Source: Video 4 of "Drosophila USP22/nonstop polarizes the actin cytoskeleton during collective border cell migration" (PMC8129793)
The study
The authors ask what nonstop (not), which encodes the fly orthologue of the deubiquitinating enzyme USP22, does in Drosophila border cells. In a normal egg chamber these cells form a small cluster at the anterior end and travel together between the nurse cells to the anterior border of the oocyte. Egg chambers are dissected from the ovary and filmed live in culture medium.

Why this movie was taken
It is the mutant counterpart of a control movie. Cells homozygous for not1, an amorphic (null) allele, are made by MARCM and carry nuclear GFP. slbo-LifeAct-GFP labels F-actin in the border cells. Both labels are GFP and appear here in one greyscale channel: nuclei mark mutant cells, LifeAct shows actin and cell outlines. Single panel, confocal z-stacks (2.5 µm slices) shown as a projection; anterior should be at the left. The printed clock runs from 0 to 330 min over 34 frames, about 10 min apart (the methods state 3 min between stacks). Scale bar 50 µm.

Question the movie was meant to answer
How do the cluster, its individual cells and its actin-based protrusions behave over time when border cells lack not?

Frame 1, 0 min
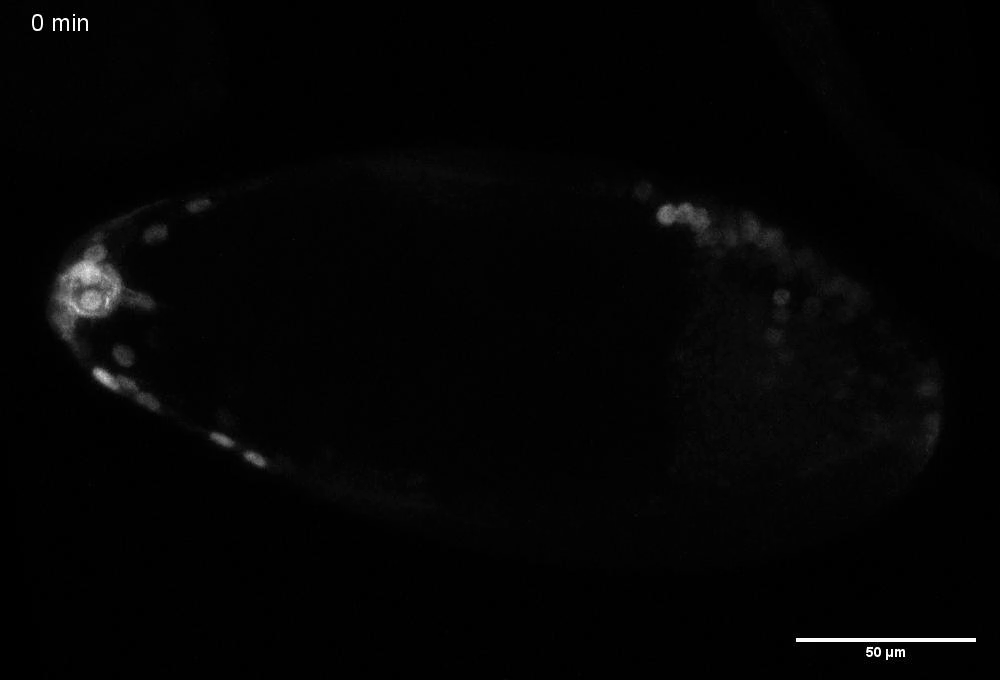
A Drosophila egg chamber holds germline nurse cells and an oocyte inside a follicular epithelium. Normally, two anterior polar cells secrete Upd, which activates JAK/STAT in neighbouring follicle cells. These switch on *slbo*, surround the polar cells and leave the epithelium as a cluster. Growth factors from the oocyte then act through PVR and EGFR to favour Rac-driven actin protrusions at the front, while adhesion and cortical actomyosin hold the group together. Nonstop removes ubiquitin from histone H2B within the SAGA complex, so its loss could alter the genes that maintain this polarity and cohesion. Outside SAGA it also protects the actin regulator SCAR from degradation (PMC6693919), so a direct effect on actin is possible too.

Here the cluster is rounded and compact at the anterior tip, still broadly in contact with the epithelium. LifeAct marks its actin-rich cortex, and one blunt protrusion of roughly 10 µm points between the unlabelled nurse cells toward the oocyte, so these cells can at least extend and orient a protrusion. Rounded GFP-positive nuclei within the cluster suggest it contains mutant cells, though possibly not exclusively. Flattened nuclei along the anterior flank mark mutant stretched follicle cells. The oocyte, with its posterior follicle layer, is about 70 µm long, at the upper end of the 50–70 µm range in which most wild-type clusters detach (PMC9519887). Departure is therefore due or slightly late, but one frame cannot establish a delay.

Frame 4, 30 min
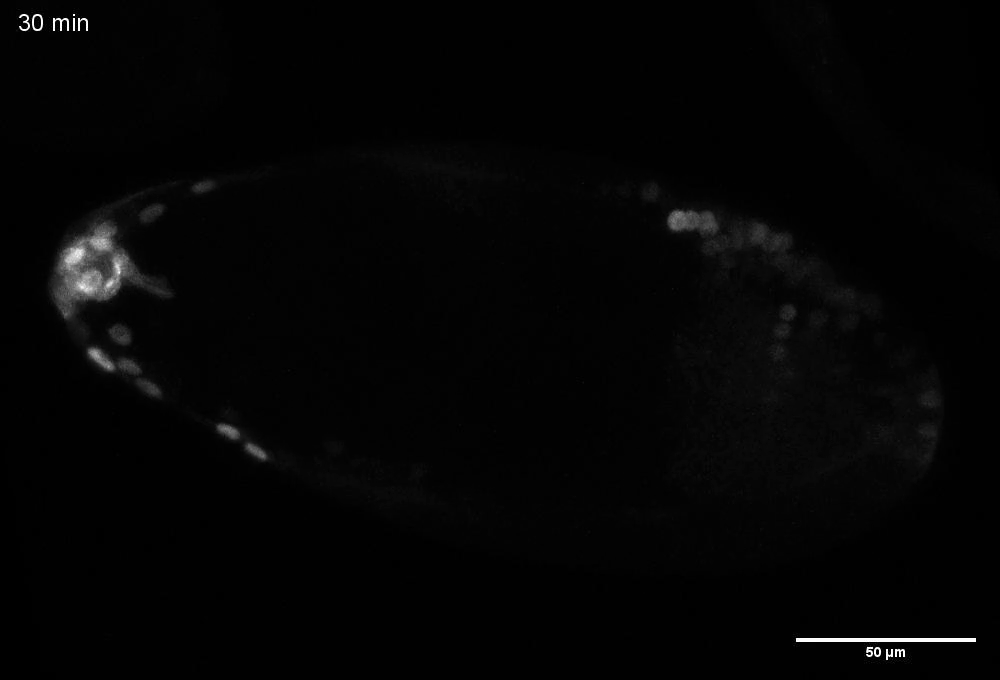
The border cells keep a single leading protrusion growing toward the oocyte, while the cluster body stays where it is. The protrusion lengthens from about 10 to 16 µm, becomes more tapered and gains a broader base. Actin assembly at the front and its rough directional bias therefore persist without *not*, perhaps through guidance receptors and Rac. The body stays at the anterior tip, keeping its place relative to the neighbouring stretched-cell nuclei and its broad contact with the epithelium.

This is not yet abnormal. Before they detach, wild-type clusters also jiggle in place behind a lasting forward extension of up to 18 µm (PMC9519887), and in the paper's control movie the body stays on the epithelium through its first half hour, later gaining only about 3–6 µm per half hour. So the cells can still build a protrusion of normal reach. What remains to be seen is whether it lasts, grips the nurse cells through E-cadherin and pulls the rear free. Behind the protrusion, GFP-positive nuclei shift and intense LifeAct patches redistribute around the rounded group, so the cells are active rather than arrested, though some of the nuclear change may reflect cluster rotation or changing depth.

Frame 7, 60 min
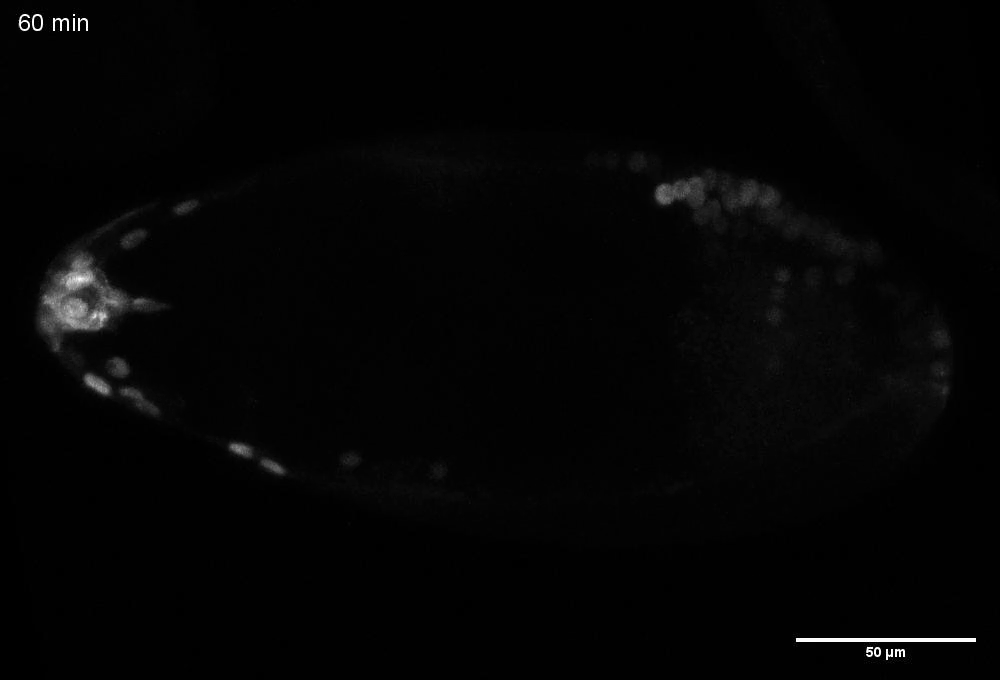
The border cells keep remodelling their front without gaining ground. The leading protrusion stays in place but broadens at its base and along its shaft by 40–50 min, then narrows by 60 min to a tapered process with a LifeAct-rich streak partway along it. Its reach hardly changes, so actin assembly is probably balanced by retraction. It now points more nearly along the egg chamber's long axis, even allowing for the chamber's drift and tilt, so some directional guidance probably persists without *not*.

The cluster goes from rounded to more angular, drawn out toward the protrusion's base, suggesting tension or cytoplasm moving forward. A short process also appears on its flank at 40 min and is gone by 60 min. Control clusters make occasional side processes too, so this one need not mean lost polarity.

The rear keeps its wide contact with the anterior epithelium, about 15 µm across, and the body does not advance past the neighbouring stretched-cell nuclei. At the same point in the paper's control movie the body had gained only about 4 µm and its rear was still joined to the epithelium. An hour of protrusion without departure therefore still fits a normal lag, as well as failed rear release or weak traction.

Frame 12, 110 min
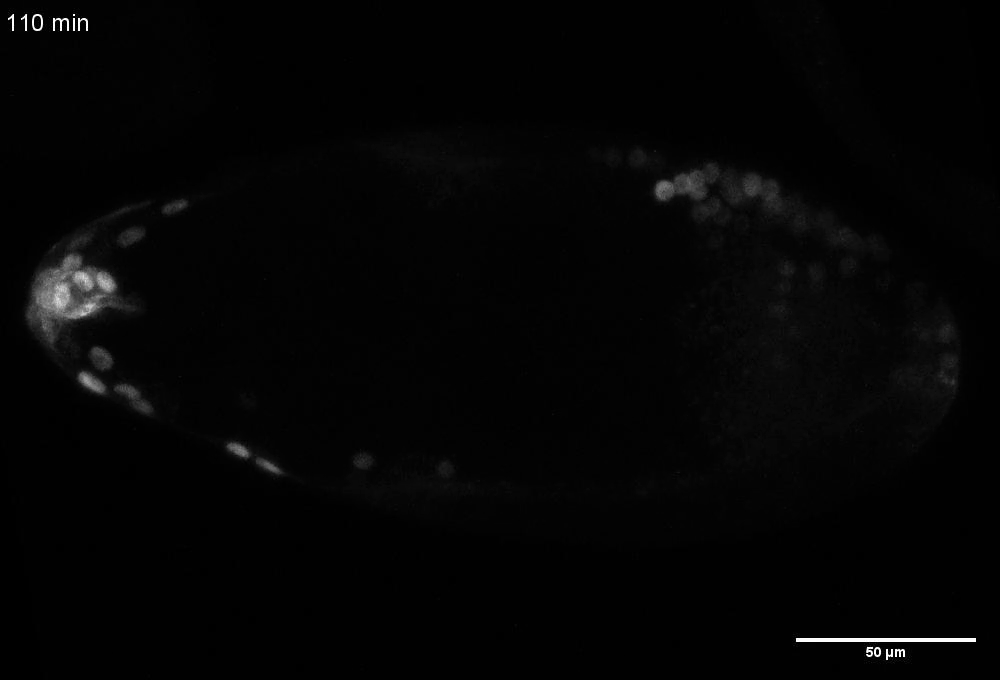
The border cells lose their leading protrusion and build another, but retraction does not bring the cluster forward. The process becomes shorter and blunter by 70 min and collapses to small spikes by 80 min. Two thin processes extend at 100 min, and one broader process of roughly 10 µm points toward the oocyte at 110 min. Without *not*, then, actin assembly can restart and is still biased forward.

A well-anchored protrusion that contracts should pull the body after it. Here the tip comes back to the body, so its grip on the nurse cells, probably through E-cadherin, is weaker than the hold at the rear. Either poor traction or excessive rear attachment would explain this.

Inside the cluster, a GFP-positive mutant nucleus moves from the flank to beside the protrusion's base between 80 and 100 min, suggesting that cells change places or the group turns. The new protrusion may therefore belong to a different cell. The rear remains broadly attached to the anterior epithelium.

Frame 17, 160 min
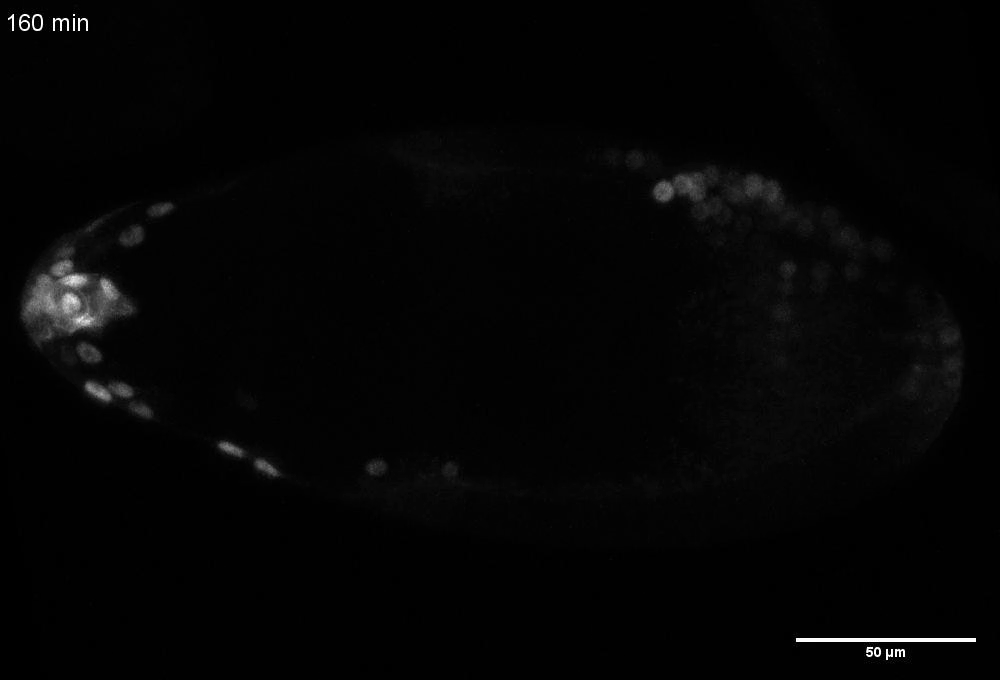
The border cells go through another failed cycle, but this time the front briefly carries part of the cell with it. From 110 to 130 min the protrusion's tip advances about 7 µm toward the oocyte, the cluster becomes wedge-shaped, and the leading GFP-positive mutant nucleus elongates and moves about 4 µm into the protrusion's base. By 140 min the process has shrunk to a spike and that nucleus has moved most of the way back.

This looks like recoil: the front probably gained some grip and pulled, then let go while the rear held. That favours rear attachment as a major restraint over a complete lack of traction, although cytoplasm flowing forward could also carry the nucleus.

The cluster is rounded at 150 min, then starts a short, broad protrusion. LifeAct-outlined cells and nuclei rearrange around one rounded nucleus, so the cells remain mobile within a cohesive group. The rear stays on the anterior epithelium, with negligible net advance.

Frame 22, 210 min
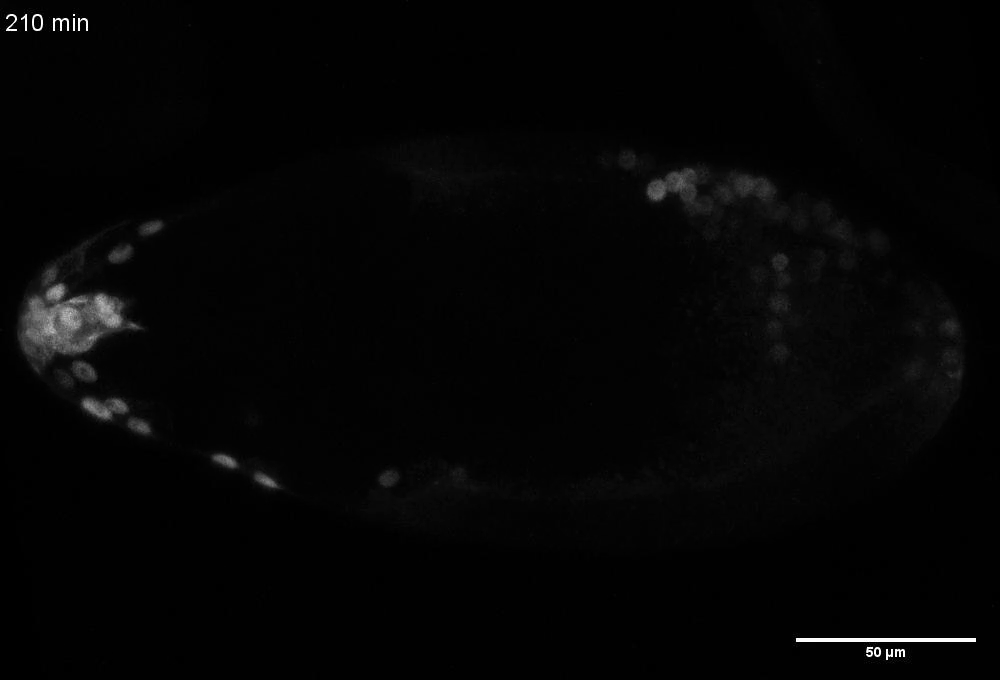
The border cells bring a second mutant nucleus to the front but still do not detach. Relative to the rounded central nucleus, the GFP-positive nucleus that sat on the flank moves forward by roughly 9 µm and ends beside the leading nucleus, although they overlap around 190–200 min. Cells can therefore shift or turn within the group while its base stays fixed: the central nucleus keeps its distance from the anterior tip, and the rear remains broadly attached. Such movement is not itself a defect, because wild-type border cells also move back and forth within the cluster before detaching (PMC9519887).

The front also fails to settle on one lasting process. A thin process at 170 min has withdrawn by 180 min, when LifeAct concentrates along a straight flank edge, perhaps a cortex under tension. Several small spikes and a flank corner follow at 190 min, and by 210 min a slender process points oocyte-ward beside shorter spikes. Probably two cells now share the lead. The paper's control cluster also began with two or three forward processes, but resolved them into one lasting leader by about 110 min and was moving ahead by this time. Here it is the lack of a lasting leader, rather than the number of processes, that looks abnormal, though firm rear attachment alone could still explain the stall.

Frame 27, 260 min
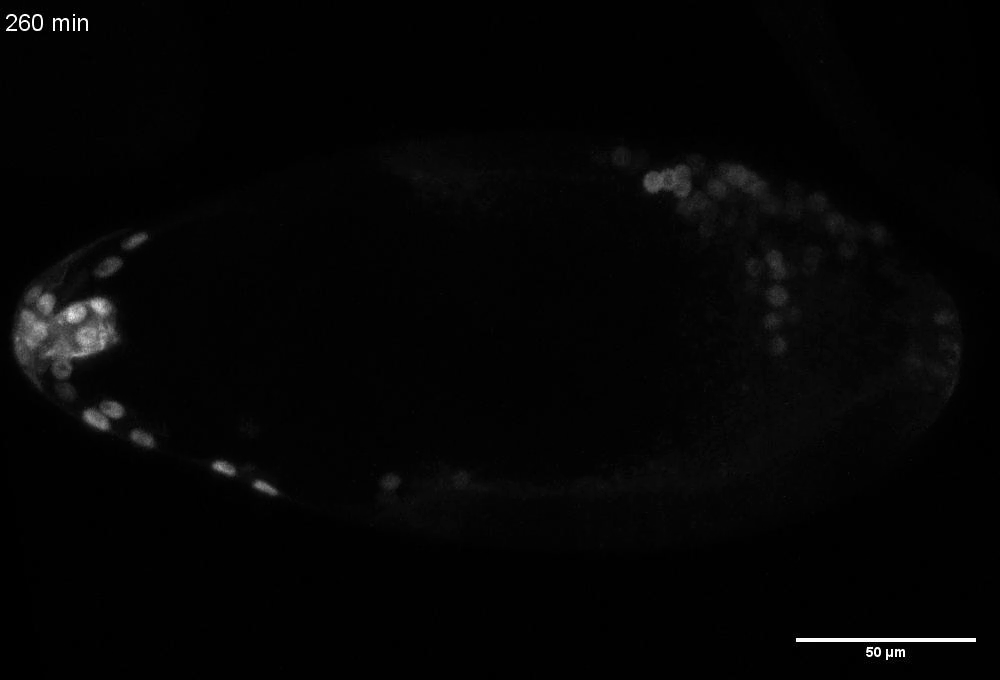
The border cells push out one more protrusion, lose it, and spend the interval rearranging rather than leaving. At 220 min the front process has a thin neck and a swollen end about 7 µm long, probably cytoplasm squeezed into a space between nurse cells. It reaches no farther than the slender process before it, and by 230 min only a small spike remains. A faint veil at 240 min and a short spike at 250 min also fail to persist, leaving a blunt front with tiny spikes. Without *not*, actin assembly keeps restarting, but protrusions are not stabilised.

The rounded central nucleus moves about 6 µm away from the anterior tip, while the body's front edge gains nothing. From 240 min, separate GFP-positive nuclei surround it along the flank and front. Cell exchange or rotation therefore explains this better than migration, though overlap makes identities uncertain. The rear narrows somewhat behind the body by 260 min, perhaps under tension, but still joins the anterior epithelium. After more than four hours, a simple lag looks unlikely.

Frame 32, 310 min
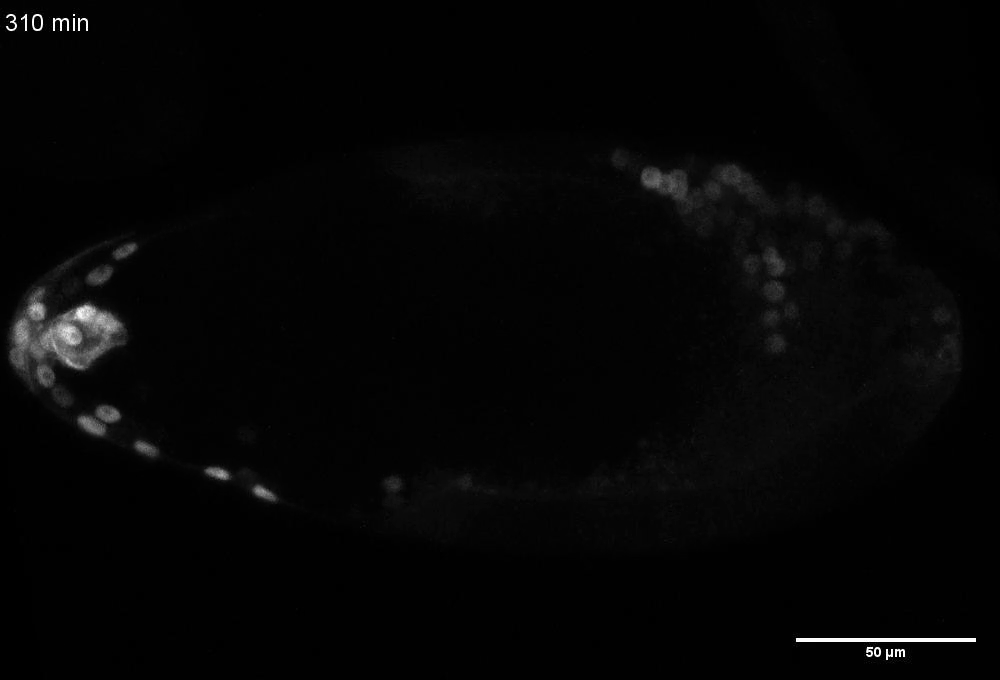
The border cells draw their rear into a neck and shift past one another, but still do not leave. From 270 to 290 min a small pointed process gives way to a thin one of roughly 8 µm; by 300 min a short stub with a swollen end remains, and by 310 min that has merged into a broad, blunt front. Protrusions still fail to last.

The body's leading edge gains about 3 µm relative to the anterior tip, but its nuclei move in opposite directions: a GFP-positive flank nucleus goes forward by nearly 4 µm while the rounded central nucleus slips back about 4 µm. The cells are therefore turning or exchanging places and perhaps stretching, rather than migrating together. Behind them, the body narrows to a neck roughly 8 µm across that still joins the anterior epithelium, so the attachment is no longer broad. Bright LifeAct foci appear near this junction at 290–300 min, possibly actomyosin contraction attempting release.

A narrowing rear is also how the paper's control cluster left, hours earlier and with its body advancing ahead of the strand. Here the neck forms with almost no advance. Incomplete detachment remains a likely restraint, alongside unstable front traction; this movie cannot separate them.

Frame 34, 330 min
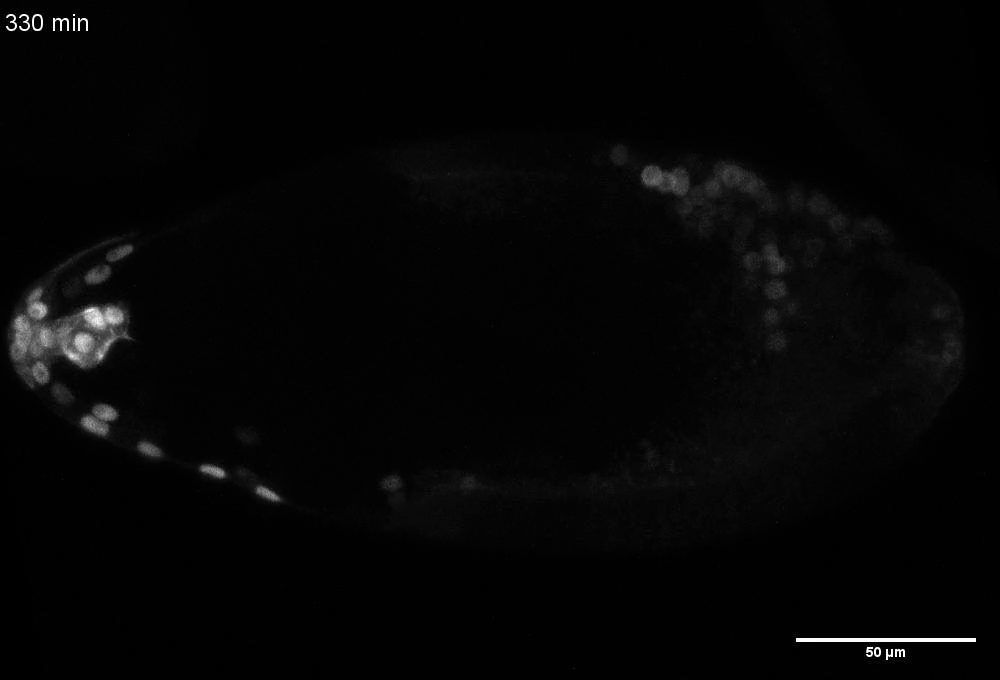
The border cells end much as they began: still sending out protrusions and rearranging, but joined to the anterior epithelium, now by a neck about 6 µm wide. From the blunt front, a pointed process appears at 320 min and by 330 min is a slender, split spike roughly 2–3 µm past the front cells. The body's front edge hardly advances, so actin assembly again fails to become traction for the group.

The rounded central nucleus moves about 4 µm forward and, mostly in the last ten minutes, about 3 µm sideways. This roughly cancels its earlier slip, while the flank nucleus continues forward, suggesting turning or exchange within the group. Two GFP-positive mutant nuclei now stand apart at the front beside the spike, and another is clear in the neck, so a trailing cell may form the tether.

The tether alone does not mark the mutant. In the paper's control movie the cluster had not reached the oocyte after 340 min either and still trailed a thin strand to the anterior tip, but its front had advanced about 50 µm, with a forward process in every frame. Here the front has gained about 12 µm on the tip, nearly all of it because the tip receded. Loss of *not* thus leaves motility and some forward bias but not lasting protrusion or coordinated advance, probably through altered actin polarity, though the movie cannot identify the molecular step.

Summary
Border cells normally leave the anterior follicular epithelium as a group: guidance receptors bias Rac-driven protrusions toward the oocyte, E-cadherin grips the nurse cells, and actomyosin holds the group together and helps free its rear. Here the cluster keeps making protrusions but never leaves. One process reaches about 16 µm by 30 min, a normal length, then collapses to spikes at 80 min. It is followed by repeated short-lived extensions: a new one at 100–130 min, with the leading nucleus moving forward and back; a slender one at 210 min; a swollen-ended one at 220 min; and a split spike at 330 min. GFP-positive mutant nuclei change relative positions throughout; three times (80–100, 160–210 and 240–330 min) a nucleus moves forward along the same flank.

Over 5.5 h the body's front and the rounded central nucleus end roughly 10 µm farther from the anterior tip, but this is not approach to the target: the tip itself recedes by about 11 µm as the chamber lengthens, and the gap of roughly 160 µm between the body and the oocyte does not shrink. The broad rear contact, still about 13 µm wide at 210 min, becomes a neck of about 6 µm by 330 min.

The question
The movie answers this partly. A cluster containing *not* mutant cells remains cohesive and keeps extending protrusions, mostly toward the oocyte, but these do not last and the group stays attached (0, 60, 160, 260 and 330 min). In the paper's control movie the cluster shows a forward process in every frame and its front advances about 50 µm in 340 min, although it too still trails a thin strand and has not arrived. So the differences are lasting protrusion and advance of the body, more than the tether itself. Short, unstable extensions with failed departure also occur when border cells fail to raise E-cadherin (PMC9519887), a useful comparison but not evidence that E-cadherin is low here.

Individual cells shift or turn within the cluster, best seen between 160 and 330 min, though overlap makes their identities uncertain and wild-type clusters also rearrange before detaching (PMC9519887). Side processes at 40 and 190 min are too few to show weaker restriction to the front; the control has some as well.

It does not separate failed detachment from poor traction, or show the molecular step. In another movie of the paper a *not1* cluster does come free of the epithelium, by about three hours, yet stalls nearby, so attachment is probably not the whole defect. It is one mosaic chamber, and unlabelled cells cannot be counted.

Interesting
1. The rear becomes a neck containing a GFP-positive nucleus (330 min). A mutant trailing cell may be unable to release the epithelium. The neck is clear, but the cause is a guess, since the control's rear also narrows to a strand while its body moves on. Laser-cutting it would test whether the freed group migrates; imaging myosin and E-cadherin there would show whether contraction or adhesion is abnormal.

2. The rounded central nucleus is GFP-positive and other nuclei rearrange around it. It could be a mutant polar cell, but "central" is judged in projection. A polar-cell defect is not needed to explain the stall: in the paper's RNAi movie, *not* knockdown in *slbo*-expressing cells, around an unlabelled centre that is probably the polar cells, also leaves the cluster attached for over two hours. Fasciclin III staining, and comparing clusters with only polar or only outer cells mutant, would test this.

3. The chamber lengthens, but the oocyte stays about 70 µm long including its follicle layer, so the movie gives no clear sign that the chamber advances in stage while the cluster stalls. The row of labelled follicle nuclei over the oocyte is present from 0 min and sits about 20–27 µm behind its front edge; these are probably main-body follicle cells rather than centripetal cells. Tilt of the chamber could hide slow growth. A membrane marker and a stage-matched control chamber would show whether growth in culture has slowed.

